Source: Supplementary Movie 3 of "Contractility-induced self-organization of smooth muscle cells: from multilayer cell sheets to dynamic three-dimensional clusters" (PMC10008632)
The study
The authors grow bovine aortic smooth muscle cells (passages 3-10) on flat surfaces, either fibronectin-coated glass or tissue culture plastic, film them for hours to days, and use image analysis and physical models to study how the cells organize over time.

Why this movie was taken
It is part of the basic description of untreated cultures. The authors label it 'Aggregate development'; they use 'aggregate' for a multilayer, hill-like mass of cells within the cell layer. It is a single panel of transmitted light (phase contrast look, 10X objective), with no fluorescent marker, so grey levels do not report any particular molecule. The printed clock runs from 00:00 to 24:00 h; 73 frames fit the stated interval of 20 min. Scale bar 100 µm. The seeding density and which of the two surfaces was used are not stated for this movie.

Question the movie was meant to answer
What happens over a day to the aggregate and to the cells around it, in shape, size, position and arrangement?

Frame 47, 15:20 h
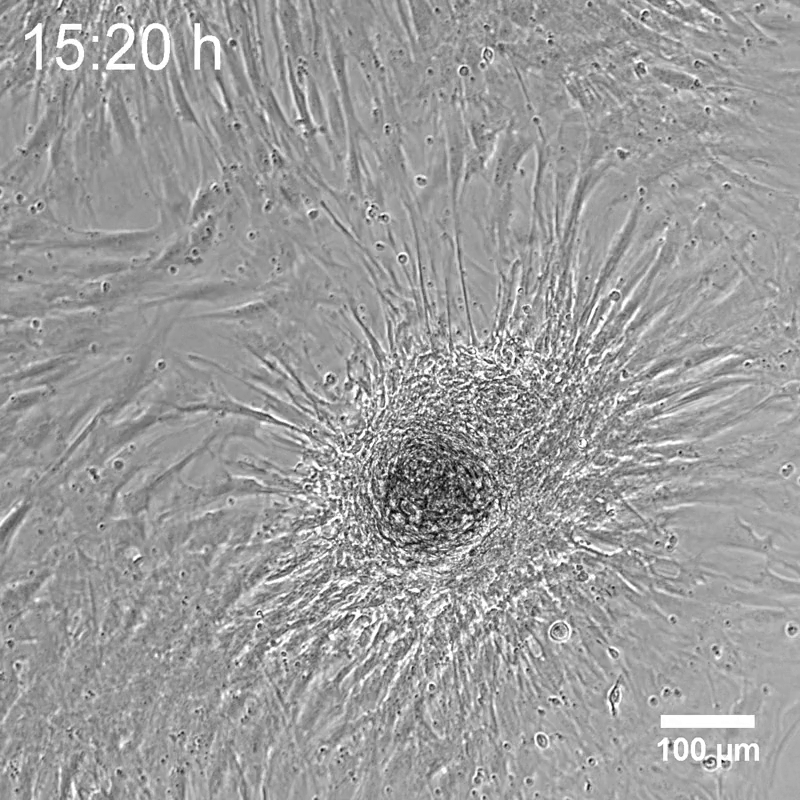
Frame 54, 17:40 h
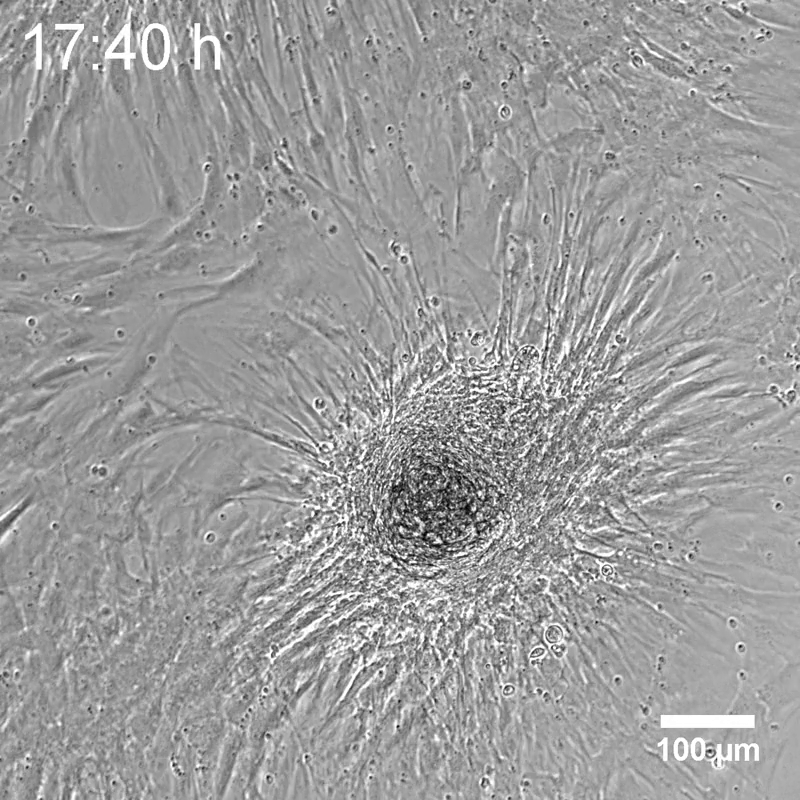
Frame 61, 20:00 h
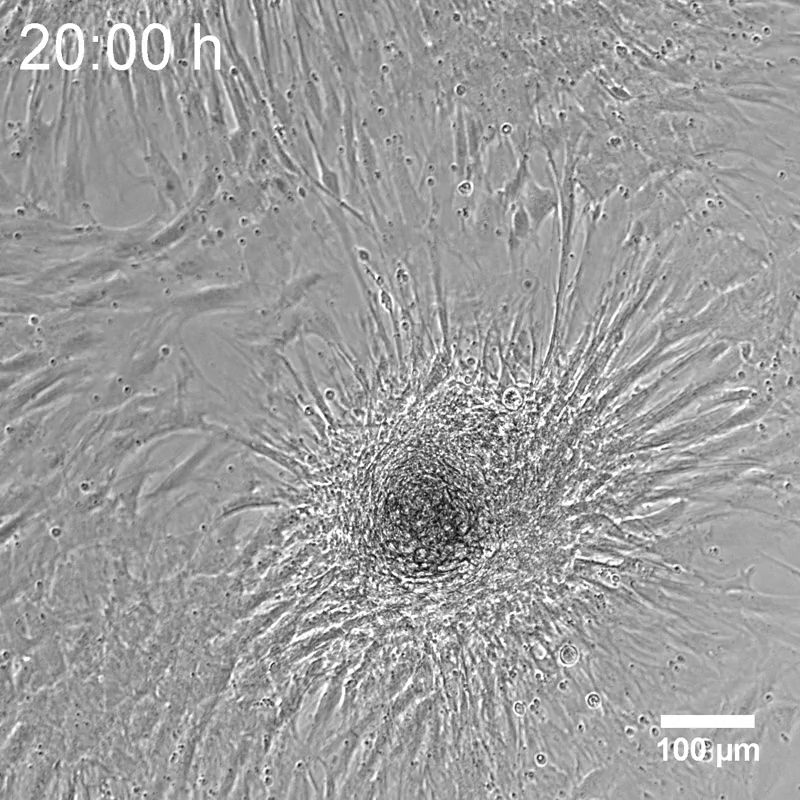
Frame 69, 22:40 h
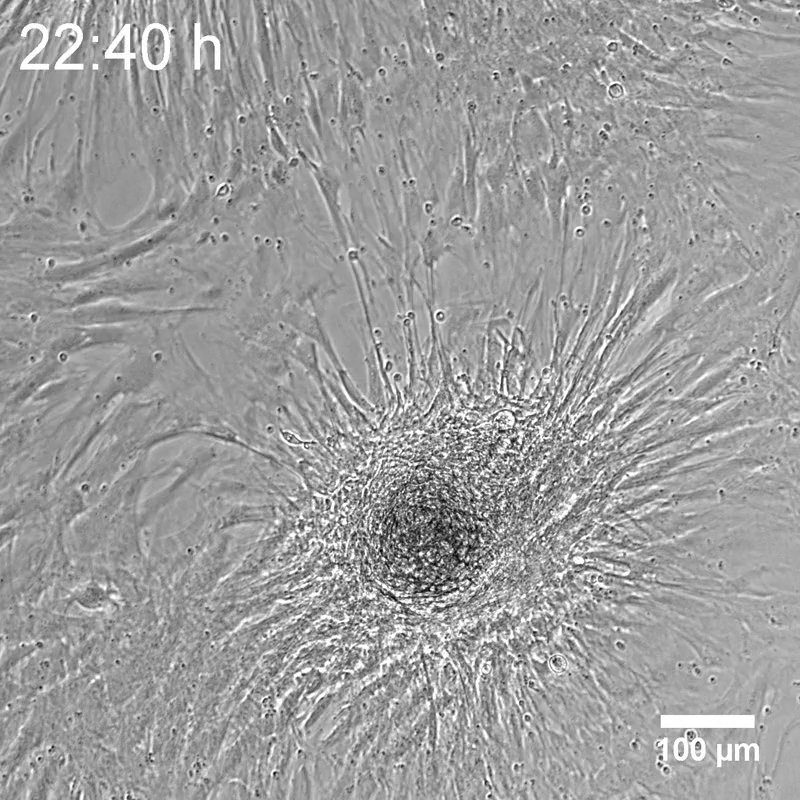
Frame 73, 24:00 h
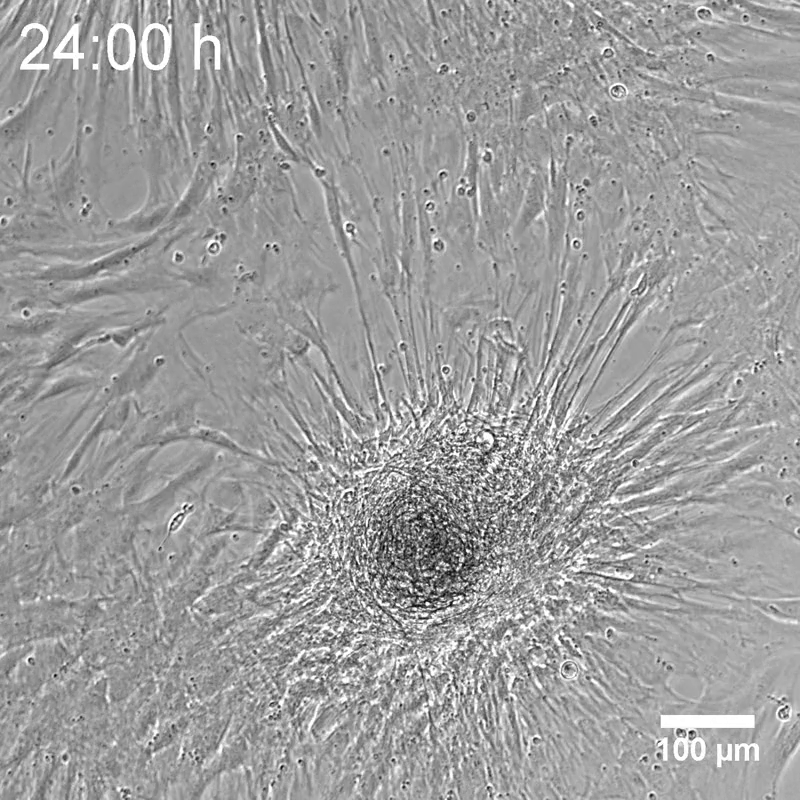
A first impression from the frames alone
A rim-riding cell body closes on the core faster than the shoulder shortens, and ends inside the rim. Frames: the granular body sits at the outermost edge of the shoulder around 17:00-18:20. By 20:20-24:00 it lies inward of the rim, with rim tissue and tether bases outside it. By rough estimate its distance to the core centre falls from about 180 to about 115 µm in 7 h. The notes put shoulder shortening at only about an eighth over the whole day. Inference: the surface of the hill may flow toward the core faster than the deeper tissue, or the rim may contract very locally, or new border cells may close outside the body. Centripetal surface transport would carry material to the hill without visible cell crawling. A loosely held dying cell could also simply be rolled or dragged inward, and it is only one marker.

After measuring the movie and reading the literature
Rim cell hops inward as nearby tethers vanish
In one mound of smooth muscle cells, one round cell at the edge moved toward the centre farther than most of the tissue beside it, and over half of its extra movement came in one 40-minute step, around the time the stretched cells just beyond it disappeared.

What could not be tested comes first. This phase contrast movie carries no depth, force or viability signal, so surface flow over deep tissue, and release as a cause, remain untested. The one movie-wide test linking tether loss to inward tissue speed was null, though it missed a loss plainly visible by eye.

An aggregate of smooth muscle cells is a hill held by a ring of stretched, radially pointing cells. The first reader saw one granular body on its upper right rim approach the core faster than the shoulder shortened.

The body is real and can be followed by eye through frames 52-73. It closes from 187 to 131 µm. Tissue in the same sector, starting 160-180 µm out, closes by 18-26 µm, giving an excess near 30 µm; outer tissue on the right flank closed by 37 µm, which cuts the excess to about 19 µm there.

The timing is what matters. In frames 54-59 the body moves -9.7 µm, against -12.7 for right-lateral and -5.4 for inner tissue. In frames 59-61 it hops 20 µm while most neighbours move about 3 µm. Later it gains another 9-15 µm. Stretched cells just beyond it are present at frame 60 and gone at 61; contrast there falls from 16.0 to 6.9. A local anchor letting go is the simplest reading, but this is one event, some of the approach precedes the loss, and match quality of 0.45 leaves a swap of cells possible. Tissue and a fan-like cell then lie outside the body, which explains why it ends inside the rim.

In Movie 4, 11 of 12 trackable round bodies moved inward more than neighbouring texture; the median lead was about 4 µm over 100 minutes. An earlier run with a wrong centre gave 9 of 14. Bodies were hand-picked, and the median lead lies within the spread of control patches, so this is a lead only.

The source paper has the mechanism but not the measurement. Fig. S3 appears to show this aggregate with stretched zones and raised speed at the upper rim; Fig. S4 and the reviewer reply describe tear-off and detached anchoring cells pulled in. PMC11285874 reports border cells that detach, rise and flow centrally. What is left as new is small: one rim body whose lead is concentrated at one tether loss. Surface beads with sparse nuclear labels in z-series would decide it.

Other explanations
(a) Surface flow faster than deep tissue, about 25%. For: about 9-15 µm excess in frames 61-73; 11 of 12 bodies in Movie 4. Against: no excess over right-lateral tissue in 54-59; a second body 20-26 px inward keeps roughly its spacing, by eye; no depth information.
(b) Two different cells across the hop, about 12%. For: 16 px jump, ring shrinks from about 30 to 20 px, match quality 0.45. Against: same dark granules in a ring, no other candidate seen. If true, the extra approach is mostly lost.
(c) Crawling or rolling of a dying cell, about 8%. For: round, granular. Against: no protrusion seen. No viability marker, so not excludable.
(d) Drift, focus or core-centre error: stage drift cancels; whole-frame sharpness is flat at 6.1-6.5; a centre error would shift body and tissue together. Local change of focus on the body is not excluded.
(e) Rim cells closing outside the body: contributes to 'ends inside the rim', cannot explain approach to the core.

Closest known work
PMC11285874 (passages opened): aggregates confined on adhesive micropatterns; border cells protrude, retract, detach, move up and flow to the aggregate centre (Fig. 4 caption, not viewed as an image). Same: border detachment followed by inward movement above the surface. Differs: patterned gel, confined and cyclic, not a smooth muscle hill in its own layer.
PMC10008632 (source, opened): same culture and the same detach-and-pull idea, stated for Movie 6.
Left as new: one tracked rim body whose lead over its neighbours is concentrated at one tether loss, and the lead of 11 of 12 round bodies in Movie 4.
PMC9617469 and PMC10019763: search hits only, not opened.

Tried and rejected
Stage drift as cause: rejected. A steady lead throughout: rejected. Tether loss predicting inward steps across the movie: not found; insensitive test. First Movie 4 comparison used a wrong cluster centre and gave 9 of 14 bodies ahead, 5 of 14 behind; redone with the measured centre and checks, 11 of 12 ahead, 1 behind, 2 dropped for failing the track check; Wilcoxon p = 0.012, but bodies were hand-picked, are not independent, and the size of the lead (median 3.4 px) lies inside the 5-95% range of null patches (-4.9 to 6.5 px). Automatic rim radius: too noisy. Tracing the body before frame 48: identity not established.

